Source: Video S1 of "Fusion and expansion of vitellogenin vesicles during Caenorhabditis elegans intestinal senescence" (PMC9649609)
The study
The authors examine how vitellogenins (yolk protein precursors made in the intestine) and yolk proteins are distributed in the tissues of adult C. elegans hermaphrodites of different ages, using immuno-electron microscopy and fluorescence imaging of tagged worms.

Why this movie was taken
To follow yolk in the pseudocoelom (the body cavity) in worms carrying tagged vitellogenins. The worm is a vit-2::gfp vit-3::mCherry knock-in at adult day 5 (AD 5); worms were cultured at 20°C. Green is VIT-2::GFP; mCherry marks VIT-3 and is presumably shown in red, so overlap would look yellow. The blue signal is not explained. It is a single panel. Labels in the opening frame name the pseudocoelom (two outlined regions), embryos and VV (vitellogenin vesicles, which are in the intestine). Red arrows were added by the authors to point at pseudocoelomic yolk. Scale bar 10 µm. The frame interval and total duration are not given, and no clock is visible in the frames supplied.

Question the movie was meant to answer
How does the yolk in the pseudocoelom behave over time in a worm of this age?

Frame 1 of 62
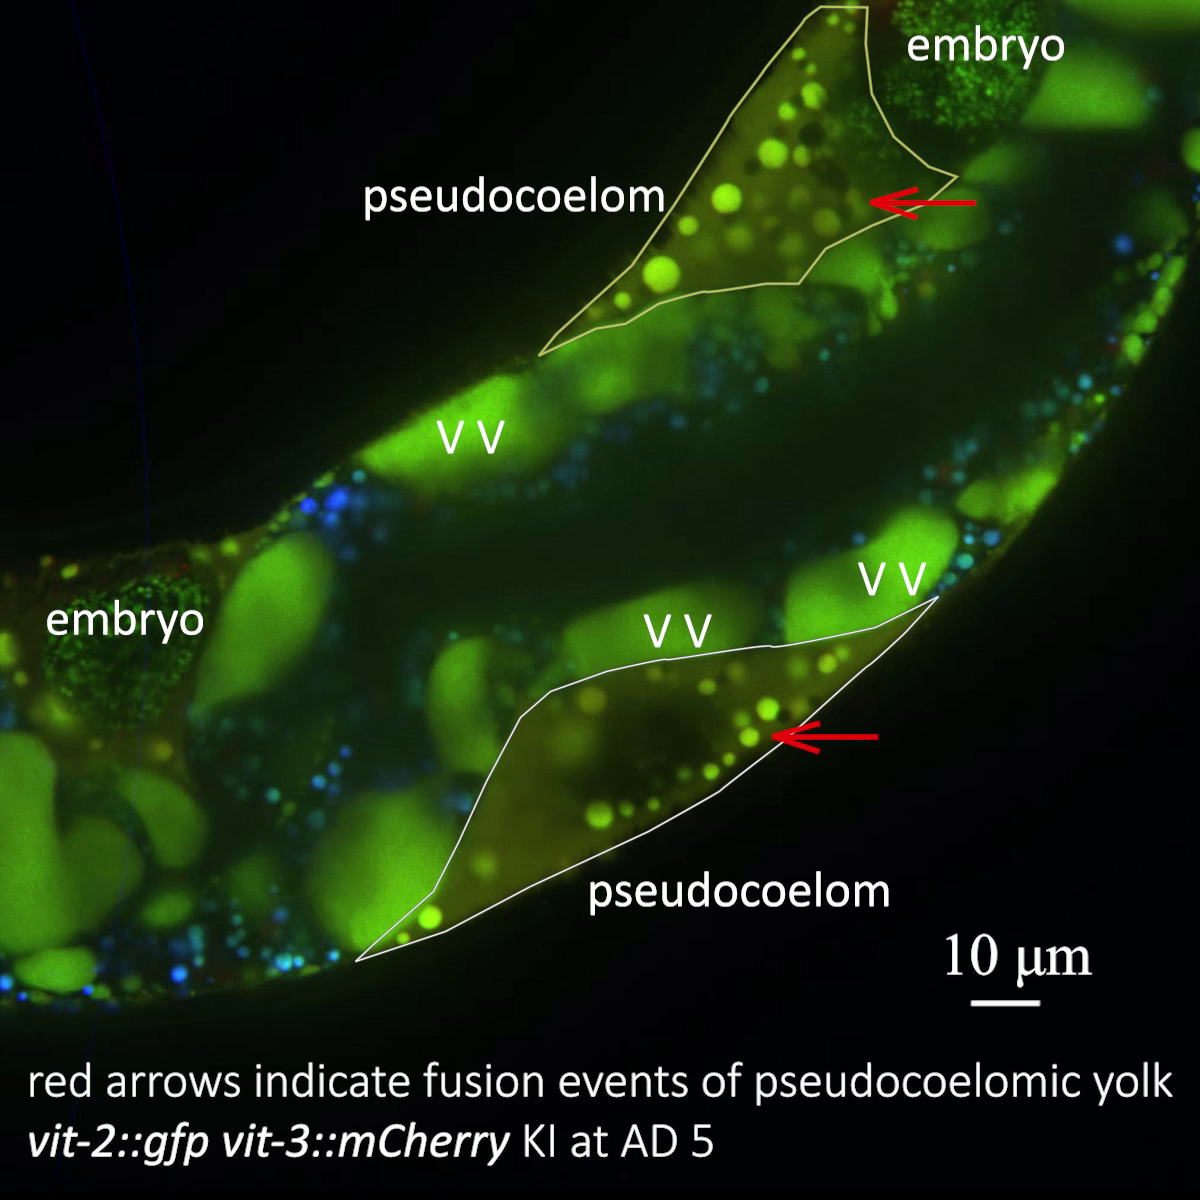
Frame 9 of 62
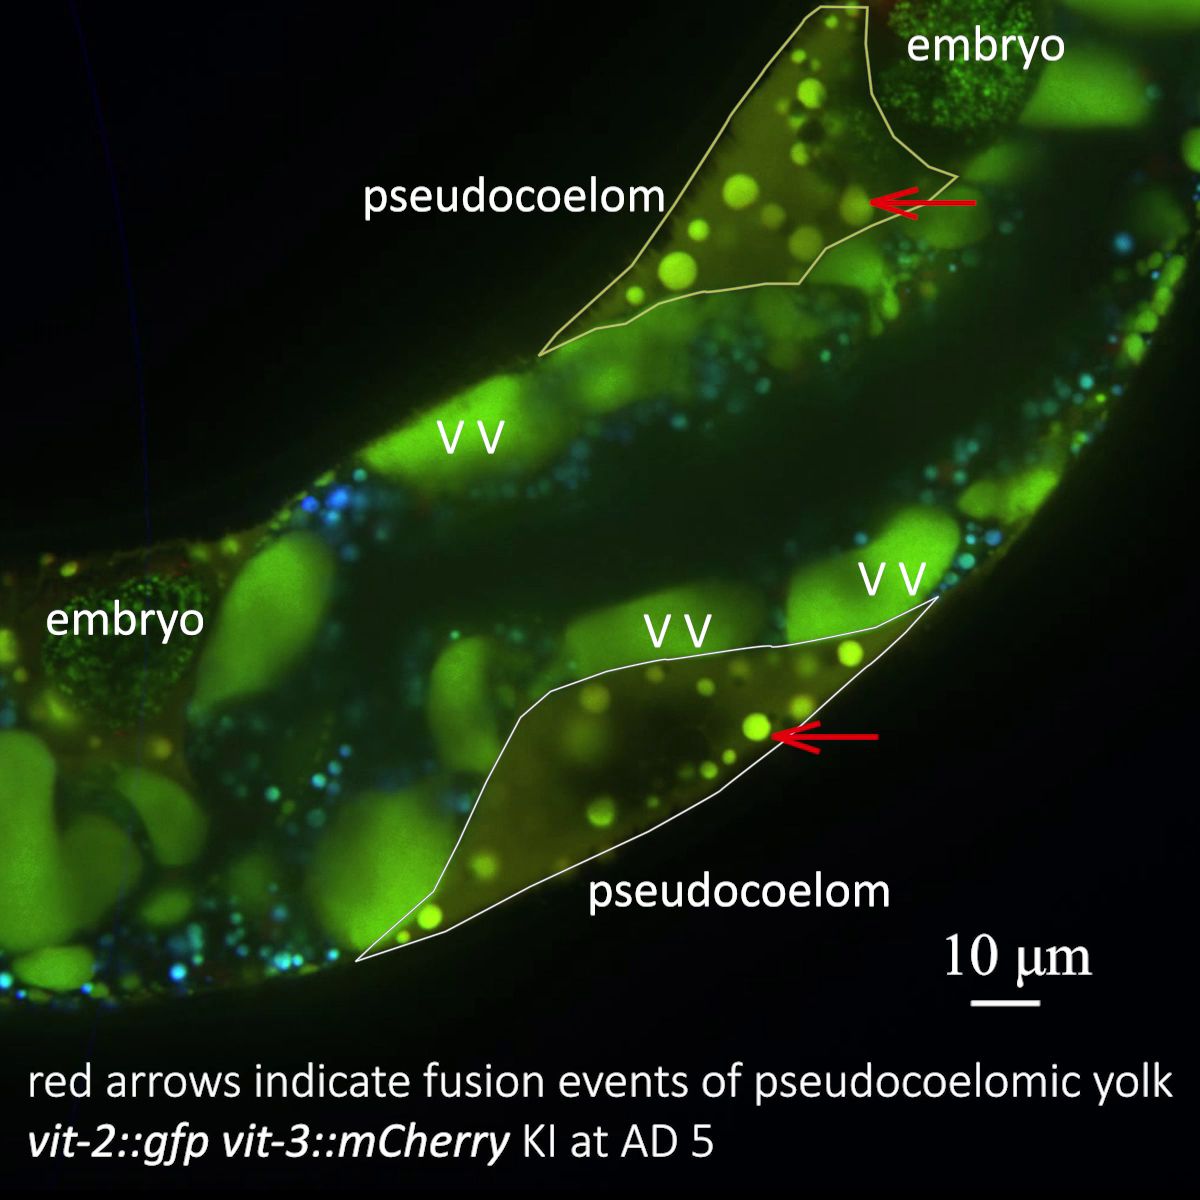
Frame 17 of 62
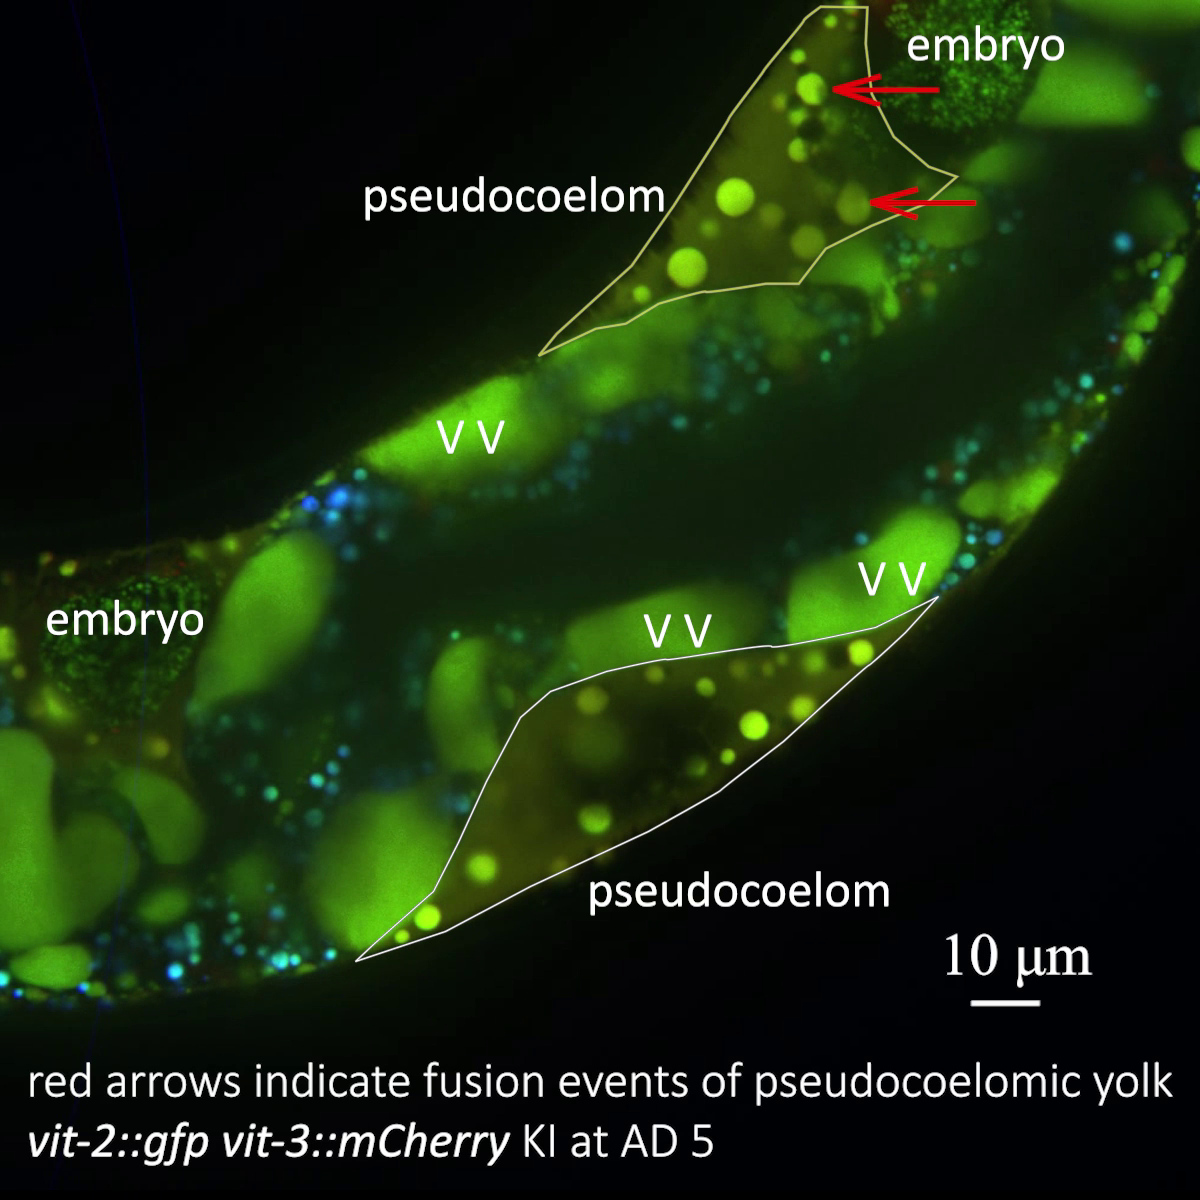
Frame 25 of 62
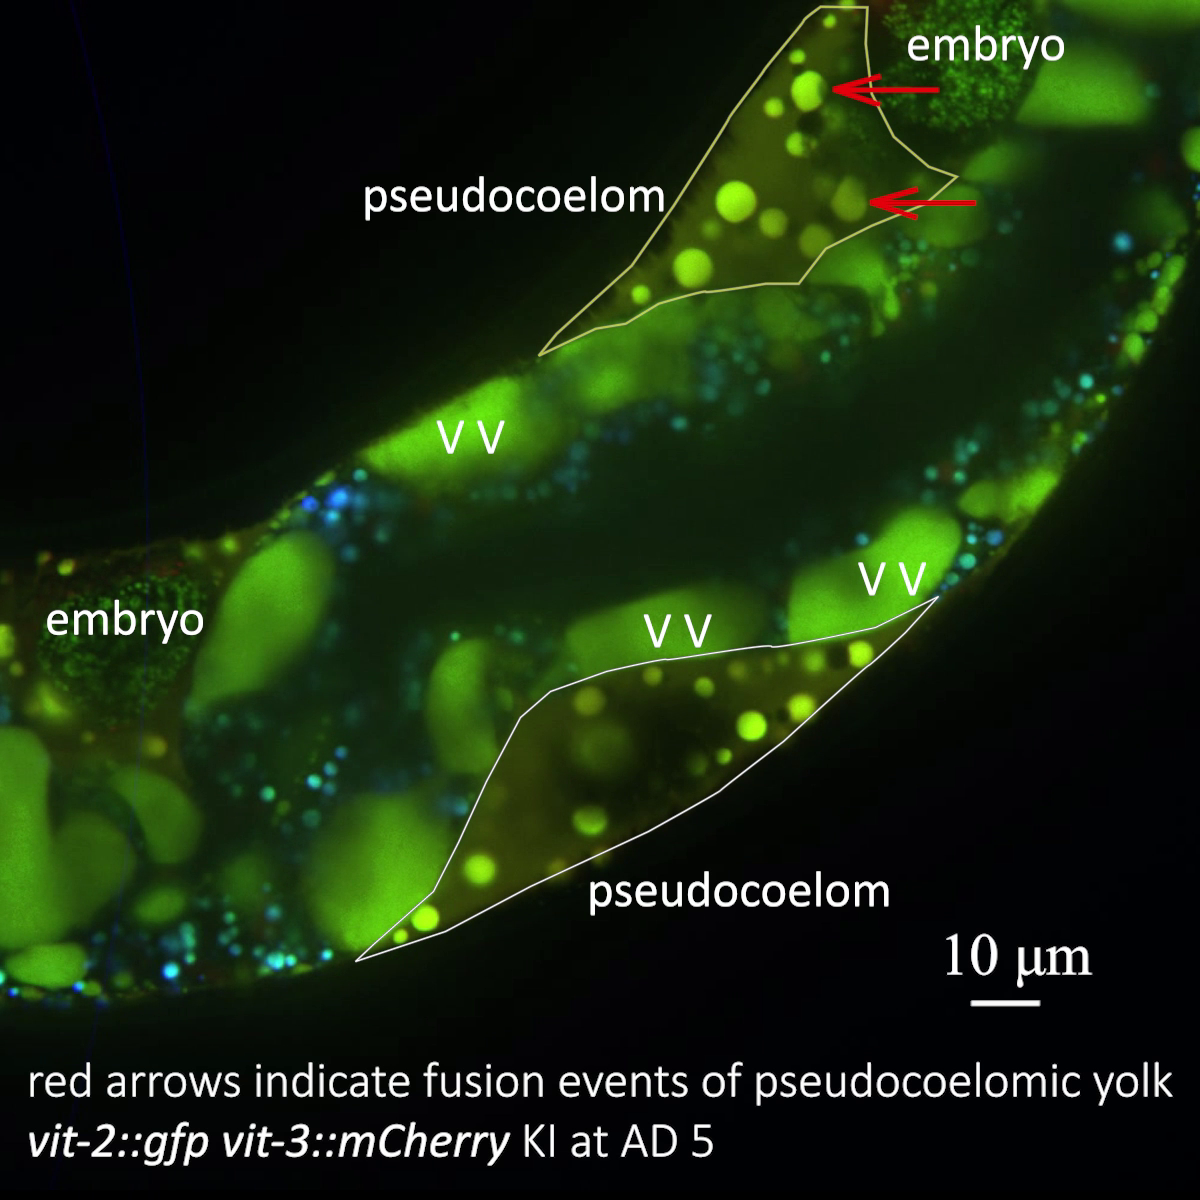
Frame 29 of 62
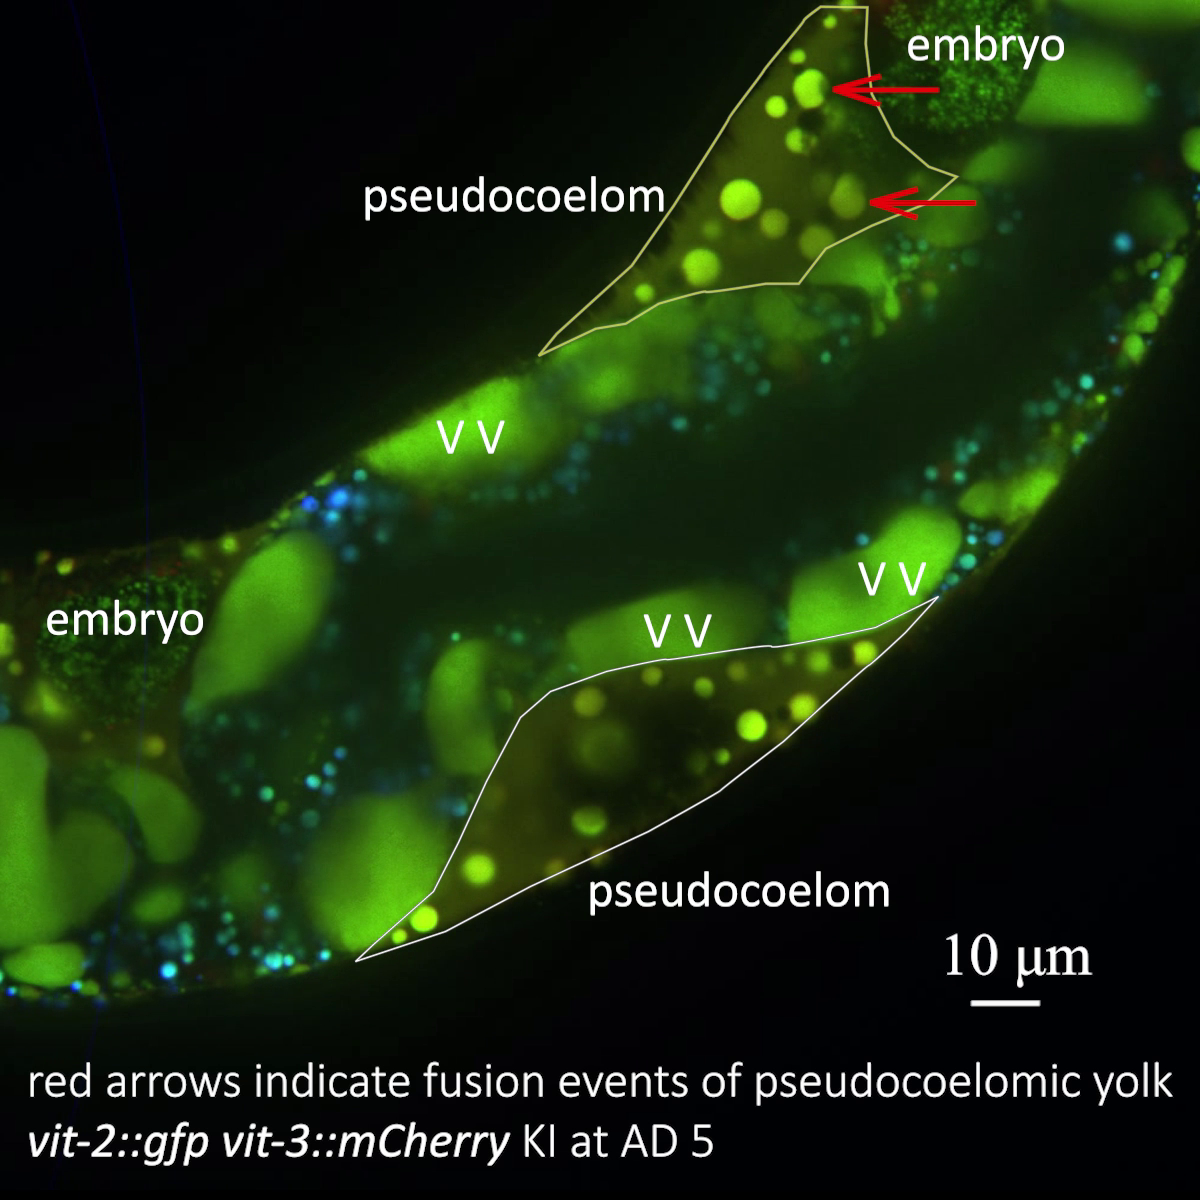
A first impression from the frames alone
A large yolk-poor domain in the cavity holds a faint, persistent sphere and greener droplets. Seen: part of the lower pocket, very roughly 20 µm wide, is much darker than the surrounding diffuse yolk in every frame. A faint round body, roughly 8-10 µm across, stays inside it while droplets at its edges come and go. Several droplets in or beside the domain look more dominated by VIT-2::GFP than the body-wall droplets. Inference: if the diffuse yolk were one well-mixed liquid, this gap should fill, so something probably occupies it. Candidates are a coelomocyte, a gonad arm or other tissue at this depth, or a yolk-poor liquid or lipid phase. Coelomocytes are known to endocytose cavity fluid, so a cell holding yolk vesicles would bear on the fate of the pool. The sphere could also be an out-of-focus droplet or gut vesicle. The earlier notes do not explain this domain.

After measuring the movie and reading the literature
Dark patch in worm's yolk-filled cavity, probably tissue
In one worm, a patch of the yolk-filled body cavity stays dark throughout the movie; it is most likely ordinary tissue bulging into view, and the faint ball reported inside it actually drifts in from its edge.

What this cannot settle comes first: the identity of the dark patch needs depth, transmitted light or a cell marker, and none exists here. There is one patch, in one of two pockets, in one worm.

In this day-5 worm the cavity below the gut holds diffuse tagged yolk and brighter yolk droplets. The patch is real. In 31 of 31 distinct frames it covers 182-214 µm2 and keeps a red signal of 0.26-0.33 of the surrounding yolk, even as those surroundings dim by over a third. Stretching contrast reveals rounded compartments, thin labelled threads and a second faint body.

The main sphere is real but not resident. It starts at the patch's left edge and goes about 9 µm right, appearing to grow from about 7 to 10 µm, while its brightness over diffuse yolk falls from 1.3 to about 1.0. Nearly all other tracked objects in the pocket shift left, with one droplet going slightly right, and the patch drifts with the pocket. So the sphere moves independently. Its colour fits cavity droplets rather than gut vesicles. I read it as a droplet at another depth sliding across; that depth ordering is inferred, and focus also changes.

The claim of greener droplets fails: three droplets at the patch have ratios 1.56-1.61, within the 1.15-1.66 of wall-side droplets, and bright ones clip in green.

The only other movie, a different strain at day 6, shows one similar dark, textured zone joined to the wall. In its 7 distinct frames free of a drawn outline, the zone moves with wall and gut, while the yolk body moves farther. The other frames were uninformative. The source paper's micrographs show a fitting candidate: thick day-6 hypodermis facing cavity yolk and holding yolk bodies several micrometres wide. I put tissue of some kind at about 70%, and hypodermis or body wall at 40-45%.

Evidence against: in frame 1 yolk and droplets separate the patch from the wall; its compartments look foam-like; and figures S1 and S2 show round, sharply bounded dim areas within cavity yolk. A separate yolk-poor or lipid phase therefore keeps about 20%. A coelomocyte, about 13% at most, is held back by size and by the sphere's arrival from outside.

The paper treats this movie only as droplet fusion. It does not name the patch, but its figures contain ordinary explanations. What remains new is small: one live, persistent, yolk-poor patch of unknown identity.

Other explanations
1. Yolk-poor liquid or lipid phase, about 20%. For: round holes and sharply bounded dimmer areas in cavity yolk (Figs S1L, S2J,O); foam-like compartments. Against: irregular outline, threads, and S2's zone moving with wall and gut.
2. Coelomocyte, about 13%. For: attached to body-wall muscle, 10-15 µm, takes up cavity fluid; compartments. Against: 20-25 µm span is large; the main sphere came in from the edge; no marker.
3. Main sphere as a hypodermal yolk organelle, about 15%. For: such organelles reach several µm. Against: about 9 µm of motion relative to the domain; more plausible for the second faint body.
4. Gonad, sheath or uterine tissue, about 10%. For: gonad and embryos appear dark beside yolk (Fig S3). Against: compartmented, small.
5. Curved gut or body wall with the sphere as gut vesicle, about 7%. Focus or roll does change, so curvature may contribute to the domain; sphere colour and opposite motion argue against a gut vesicle.
6. Display/compression artefact: rejected; present in both channels in 31/31 frames.
Rivals 3 concerns only the sphere and is not exclusive with the others.

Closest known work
Nearest: PMC9649609 (source, opened). Same: strains, ages, and large yolk organelles in hypodermis next to cavity yolk by EM. Differs: fixed sections; this live dark patch is not mentioned. What is left as new: only that one such patch, in one worm, stays yolk-poor through a live movie.
PMC6108400 (opened, passages): age-related cavity lipoprotein pools; ectopic deposition in muscle and epidermis, data not shown.
PMC10298762 (opened, passages): coelomocytes 10-15 µm, wall-attached, endocytic; supplies the rival only.
PMC12507027 (opened, passages): gut can re-take cavity yolk; different compartment.
PMC8492707 (opened, one passage): yolk venting.
PMC4989181 (title and abstract only): live CARS detection of cavity yolk.

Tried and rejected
Disc fit of sphere ran away from frame 35: discarded. Circle search locked on an internal crescent at frames 57-61: those values discarded; its centres and diameters also scatter in frames 11-15 and 39-45. Radial profiles with eye-set centres used instead; they are not blind. Wall-position threshold caught text and arrows. Left-edge width is confounded by the sphere. S2 edge detector gave no single fixed edge, so dimming by overlap is unproved; the S2 diffuse and dark boxes are fixed in the image, and two outlying ratios (0.46, 0.38) come when yolk or a hole crosses them. S2 registration is informative for only 7 of 20 distinct frames, and wall and gut boxes give scattered values in the rest. First droplet-tracking run returned nothing and was rerun. The blue channel shows no distinctive signal in the domain.

